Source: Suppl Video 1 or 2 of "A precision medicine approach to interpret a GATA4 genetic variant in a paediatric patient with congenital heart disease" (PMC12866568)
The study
The authors use CRISPR editing to put a patient's heterozygous GATA4 p.Arg284His variant into human KOLF2-C1 induced pluripotent stem cells, differentiate edited clones and matched isogenic controls into cardiomyocytes with commercial kits, and compare cell function, markers and gene expression.

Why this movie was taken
It is a representative recording of a differentiated culture, made alongside scoring of cultures by the percentage of beating cells. Video 1 is control clone 4.9 (GATA4 WT) and Video 2 is variant clone 4.5 (GATA4 VUS); which genotype this file shows is uncertain. Single panel, light microscopy of living cells, with no fluorescent marker described, so contrast comes from the cells themselves. The day of differentiation, whether the atrial or ventricular kit was used, and the frame interval are not stated for the video. There are 162 frames and no printed clock. Scale bar 100 µm.

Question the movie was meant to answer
Does the differentiated culture show contractile movement and, if so, where in the field and with what rhythm?

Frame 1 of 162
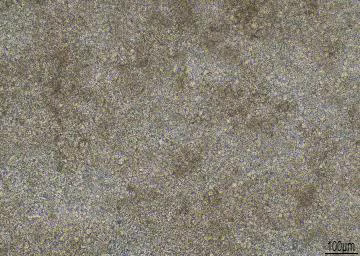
The culture is a crowded sheet of cardiomyocytes and probably some non-muscle cells, differentiated from human induced pluripotent stem cells. In the heart lineage, GATA4 works with partners such as NKX2-5 and TBX5 to switch on sarcomere and other cardiac genes. Arg284 lies in its C-terminal zinc finger, the main DNA-binding domain, so the His variant could weaken that programme, with one normal allele remaining. Cells edited at the neighbouring residue, Arg283Cys, still formed beating cultures that looked like their controls (PMC10696868).

In other cultures of this kind, immature cardiomyocytes fire spontaneously. Membrane currents and calcium cycling by the sarcoplasmic reticulum set the pace, calcium entry triggers further release, and calcium binding to troponin lets myosin pull on actin. Gap junctions carry excitation between neighbours and adhesions transmit force, so a coupled sheet can twitch together while passive cells are tugged along. The movie asks whether this machinery works here, where and how regularly; it cannot by itself identify the genotype.

At this moment the cells cover the whole field without evident gaps, and denser patches tens of micrometres or more across, probably where cells pile up or the sheet thickens, merge into the thinner areas. Individual borders and striations are not resolved. One still frame cannot tell contraction from rest, so the sheet could be at any point of a beat and this need not be its resting position.

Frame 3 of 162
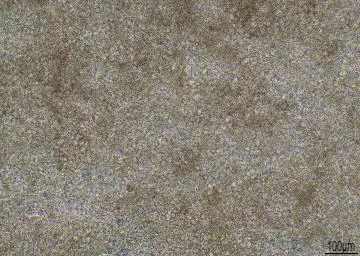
The sheet is beating: the cells are caught near the height of one contraction and relax over these three frames. Compared with where they next come to rest, cells across the field are displaced by about 5 µm at frame 1, 4 µm at frame 2 and under 3 µm at frame 3. The dense patches travel with the sheet and nearly keep their spacing, so this motion is easy to overlook if only their arrangement is followed.

The return is not simultaneous. Cells near the compact dense spot across the culture are almost back by frame 3, while cells around the near end of the sheet, beyond the elongated band, still sit about 4 µm away. Relaxation therefore sweeps across the layer. In cardiomyocytes generally, calcium is pumped back into the sarcoplasmic reticulum and exported, troponin-tropomyosin again hides actin from myosin, and elastic structures restore length; only that mechanical return is visible here.

One partial beat gives no rhythm, and it says nothing about whether the GATA4 variant is present.

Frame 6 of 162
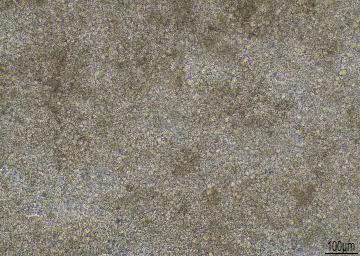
The sheet finishes relaxing and comes to rest. Between frames 3 and 6 the remaining displacement falls from just under 3 µm to nothing measurable, and by frame 5 nearly all cells are within a fraction of a micrometre of their resting place. The last cells to arrive lie at the end of the layer beyond the elongated dense band, which still hold about 3 µm of displacement at frame 4, when those near the compact spot across the culture have already settled.

This end of the beat is gradual and ordered, as expected if crossbridges detach as calcium falls and the stretched, adherent layer recoils. Some cells may recoil passively, because neighbours that have finished shortening no longer pull on them. At frame 6 the image barely changes from the frames either side, so the cardiomyocytes are between beats, when cytosolic calcium should be low and pacemaking currents are probably drifting the membrane toward threshold. The movie shows the mechanical rest and not those currents.

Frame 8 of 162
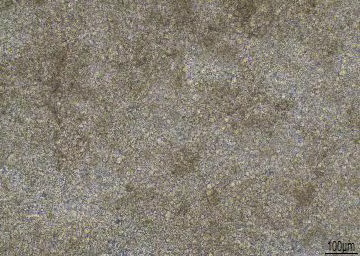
The cardiomyocytes are between beats, with the first hint of the next one. At frames 6 and 7 almost the whole sheet holds its resting position. By frame 8 most cells have still moved only about 0.3 µm, but those along the border near the compact dense spot, across the culture from the elongated band, have crept 1 to 2 µm.

The pause is what relaxed heart muscle cells would show while calcium is back in its stores and the pacemaking depolarisation builds. The early creep could mean that cells near the compact spot contract first, or that cells outside the field have already shortened and are starting to pull on this border. The elongated band and its narrow dark seam hardly move, so the seam is a lasting ridge or thicker strip and not the place where the beat begins. The layer is now poised at the foot of a contraction, though three frames alone cannot say what triggers it.

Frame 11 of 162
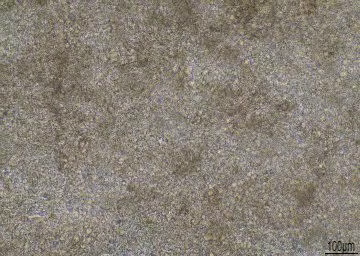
The sheet contracts. From frame 8 to frame 11 cells across the field shift by about 6 µm, first along the length of the elongated band and then across it, toward the side holding the compact dense spot. Nothing like this could come from grain, because whole neighbourhoods move together.

The movement spreads. At frame 9 cells at the compact spot have already moved nearly 6 µm while those at the opposite end of the sheet have moved less than 1 µm; at frame 11 that far end is displaced about 7 µm and the compact spot is already returning. Distance between band and compact spot first widens by about 3 µm, then narrows by a similar amount, so cells ahead of the wave are probably stretched before they are drawn in themselves.

This is the pattern expected when myosin shortens electrically coupled cells in sequence and adhesions pass the pull to neighbours. Which cells pull and which are dragged cannot be told, because no calcium or voltage is reported. The group of cells that forms a ring beside the band becomes clear at frames 10 and 11, as the sheet reaches its displaced state.

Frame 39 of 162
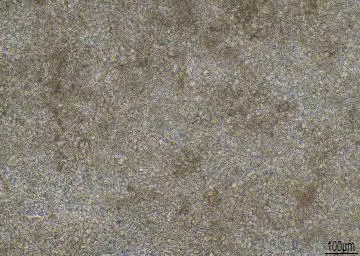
The sheet beats repeatedly between frames 11 and 39. After relaxing from the contraction at frames 10 to 11, it contracts again near frames 20, 29 to 30 and 39, with rests near frames 15, 25 and 34. Beats are about 9.5 frames apart, and each carries most cells 5 to 6 µm before they return.

Frame 39 catches a beat just short of its full spread: the compact spot is already past its peak, the elongated band is displaced about 5 µm, and the far end of the layer beyond it has only begun to follow. The same order recurs, so excitation or pull arrives from the compact-spot side each time. A steady rhythm of this kind fits spontaneous pacemaking, in which one fastest site captures coupled neighbours, although no site of origin is visible.

Every rest brings the cells back to the same place within a fraction of a micrometre. The layer therefore neither compacts nor peels: adhesions hold, and each shortening is fully reversed, as calcium removal and elastic recoil would allow.

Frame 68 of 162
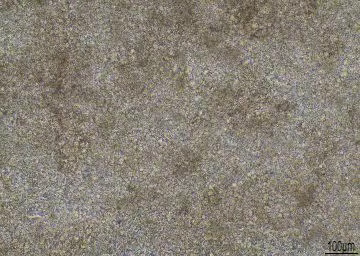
The sheet keeps beating on schedule, contracting near frames 49, 58 and 68 and resting near frames 44, 53 to 54 and 63. Frame 68 lies at the height of a beat, with most cells displaced about 6 µm. Timing and size match the earlier beats, so the cells recover fully and neither tire nor speed up.

The ring-like cell group beside the band marks the cycle. Its outline is clear at frames 58 to 59, when the sheet is drawn across, indistinct from about 61 to 65 as the cells return and rest, and clear again at 67 to 68 as they contract. Local tilting or thickening as the cells are pulled probably changes how they refract light. The group moves with its neighbours and follows the spread of motion across the culture, so it need not be a separate contractile focus.

In other heart cell cultures such a repeated cycle comes from calcium release that lets myosin pull, then reuptake and recoil. The rhythm seen here is its mechanical outcome and carries no information about genotype.

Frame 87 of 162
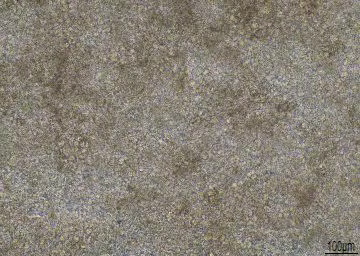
The cardiomyocyte sheet completes two more beats, peaking near frames 77 to 78 and 87, with rests near frames 73 and 82. It passes from one contracted state at frame 68 to another at frame 87, which is why these two frames look alike although the cells have relaxed fully in between.

The contraction again reaches most of the field, about 6 µm at frame 87. At frame 86 the cells near the compact spot are already pulled across by about 5 µm while the far end has moved less than 1 µm, so the beat keeps its direction of spread. The ring-like cell group beside the band clears at 77 to 79, fades around 81 to 83 while the sheet rests, and returns by 86 to 87, in step with the whole layer.

This sameness from beat to beat suggests that one route of excitation is used each time and that cells are coupled well enough to follow it. Rest positions do not creep, so calcium removal and elastic recoil restore the cells completely before the next contraction.

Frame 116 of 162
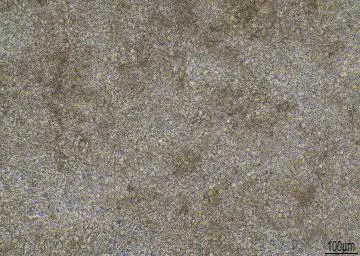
The cardiomyocyte sheet contracts three more times, near frames 97, 106 and 116, with rests near frames 92, 101 to 102 and 111. Frame 116 sits at the height of the last of these, with most cells displaced about 6 µm, and the compact-spot side is already beginning to return.

The ring-like cell group beside the band is fairly clear at 106, indistinct around 109 to 113 and clear by 116. Texture shifts across the whole field over the same frames because the whole layer is relaxing and contracting again, which is what a coupled sheet should do. A twitch confined to the ring would have left distant cells still.

Intervals between beats stay at about 9.6 frames. A regular, field-wide rhythm favours a single dominant pacemaker, or an excitation wave entering from outside the field, over many independent cells beating at their own rates. Full return at each rest shows that adhesions still hold the layer and that relaxation is complete. None of this distinguishes GATA4 variant from control.

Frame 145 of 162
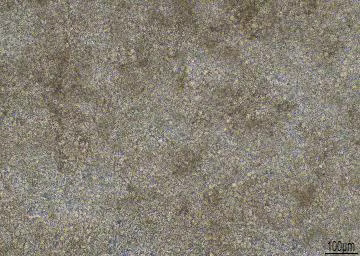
The cardiomyocyte sheet beats three more times, near frames 126, 135 and 145, and rests near frames 121, 130 and 140. By frame 145 most cells are again displaced about 6 µm, as in earlier contractions, so the strength of the motion has not declined.

The onset of the last beat is well caught. At frame 140 the cells are at rest; at frame 143 those toward the compact spot have moved 4 to 5 µm while the end of the layer beyond the elongated band has barely started; by 145 that end is displaced about 6 µm and the compact-spot side is recoiling. The ring-like group is clear at 135, fades while the sheet relaxes and rests, and sharpens again at 144 to 145 as the motion passes through it.

Many cells therefore shift together in each cycle, which argues for good mechanical coupling. Electrical coupling through gap junctions would give the same order, but force passed through adhesions also contributes, and motion alone cannot separate them or reveal the GATA4 genotype.

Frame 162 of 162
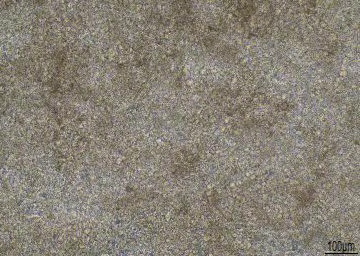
The sheet beats to the end of the recording. It relaxes from the contraction at frame 145, rests near frames 149 to 150, contracts again at about 154, rests near 159, and is entering another contraction as the movie stops. At frame 162 most cells have moved about 2.5 µm, those beside the compact spot about 4 µm, and those at the far end beyond the elongated band less than 1 µm, so this beat spreads from the same side as the others.

The ring-like cell group follows the cycle: it sharpens around 154 when the sheet is drawn across, loses its outline by 157 as the cells return, and stays indistinct through the rest. Its fading marks relaxation and the pause that follows.

The resting position matches that of the start, so the layer has stayed attached and each contraction has been undone by relaxation and recoil. The rhythm is unbroken at the last frame. Without a frame interval it cannot be given in beats per minute, and the GATA4 genotype remains unknown.

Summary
The cardiomyocyte sheet beats steadily across the whole field for the entire recording. Seventeen contractions peak between frames 1 and 154, about 9.6 frames apart, and an eighteenth begins as the movie stops. In each, most cells shift about 6 µm (4 to 8 µm depending on place), then return to the same resting position within a fraction of a micrometre. The dense patches travel with the sheet and nearly keep their spacing, so their arrangement looks still although they move. The ring-like cell group beside the elongated band sharpens when the sheet is displaced and fades when it relaxes.

The beat spreads. Cells near the compact dense spot move first, and those beyond the elongated band follow about two frames later. All are drawn toward the compact-spot side, and on average the layer is slightly stretched before it compacts.

From other work, spontaneous pacemaking opens calcium channels, released calcium lets myosin pull on actin, gap junctions spread excitation, and calcium removal with elastic recoil restores length. The movie shows only the mechanical result. The sheet neither compacts lastingly nor detaches.

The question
Yes, the culture shows contractile movement. It occupies the whole field, is largest on the compact-spot side away from its nearest border and weakest along that border, and repeats every 9.6 frames with interval variation of about 0.1 frame, too small to separate from frame sampling. There are no pauses and no measurable change in beat size. Compression, drift or stage movement cannot explain it, because the motion is graded, differs in size and timing between regions, and leaves the printed scale bar still. The site of first excitation is not shown; it may lie near the compact spot or outside the field. Without a frame interval there is no rate in beats per minute. Nothing identifies the genotype, and regular beating would not: cultures edited at the neighbouring GATA4 residue, Arg283Cys, beat like their controls (PMC10696868). The paper's other recording also beats, but stretches of repeated, slowed frames prevent a fair comparison of rates.

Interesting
First, the period and the direction of spread are nearly constant over all cycles. One dominant pacemaker capturing a coupled sheet would explain this. I am confident of the regularity, less of the cause. Calcium or voltage imaging, with a gap-junction blocker, would test it.

Second, the mechanical wave takes about a quarter of a cycle to cross roughly a millimetre. In paced sheets of similar cells excitation travelled at about 0.2 m/s, and spontaneous contraction did not always start in the order of excitation (PMC7511828); at that speed it would cross this field in under 10 milliseconds. Unless the culture beats extraordinarily fast, the visible lag therefore probably reflects slow conduction, delayed shortening, or cells first dragged by neighbours and then contracting themselves. The brief stretch before compaction favours some dragging. Confidence is moderate. Simultaneous calcium imaging and displacement mapping would separate these.

Third, each beat is mildly asymmetric: cells take about two frames to reach their furthest point and three to return, then spend nearly half the cycle close to rest. Slower relaxation, limited by calcium removal or passive recoil, would fit. Confidence is moderate for the asymmetry, given so few frames per beat, and low for its cause. High-speed recording with calcium imaging in both genotypes would test whether GATA4 affects it.

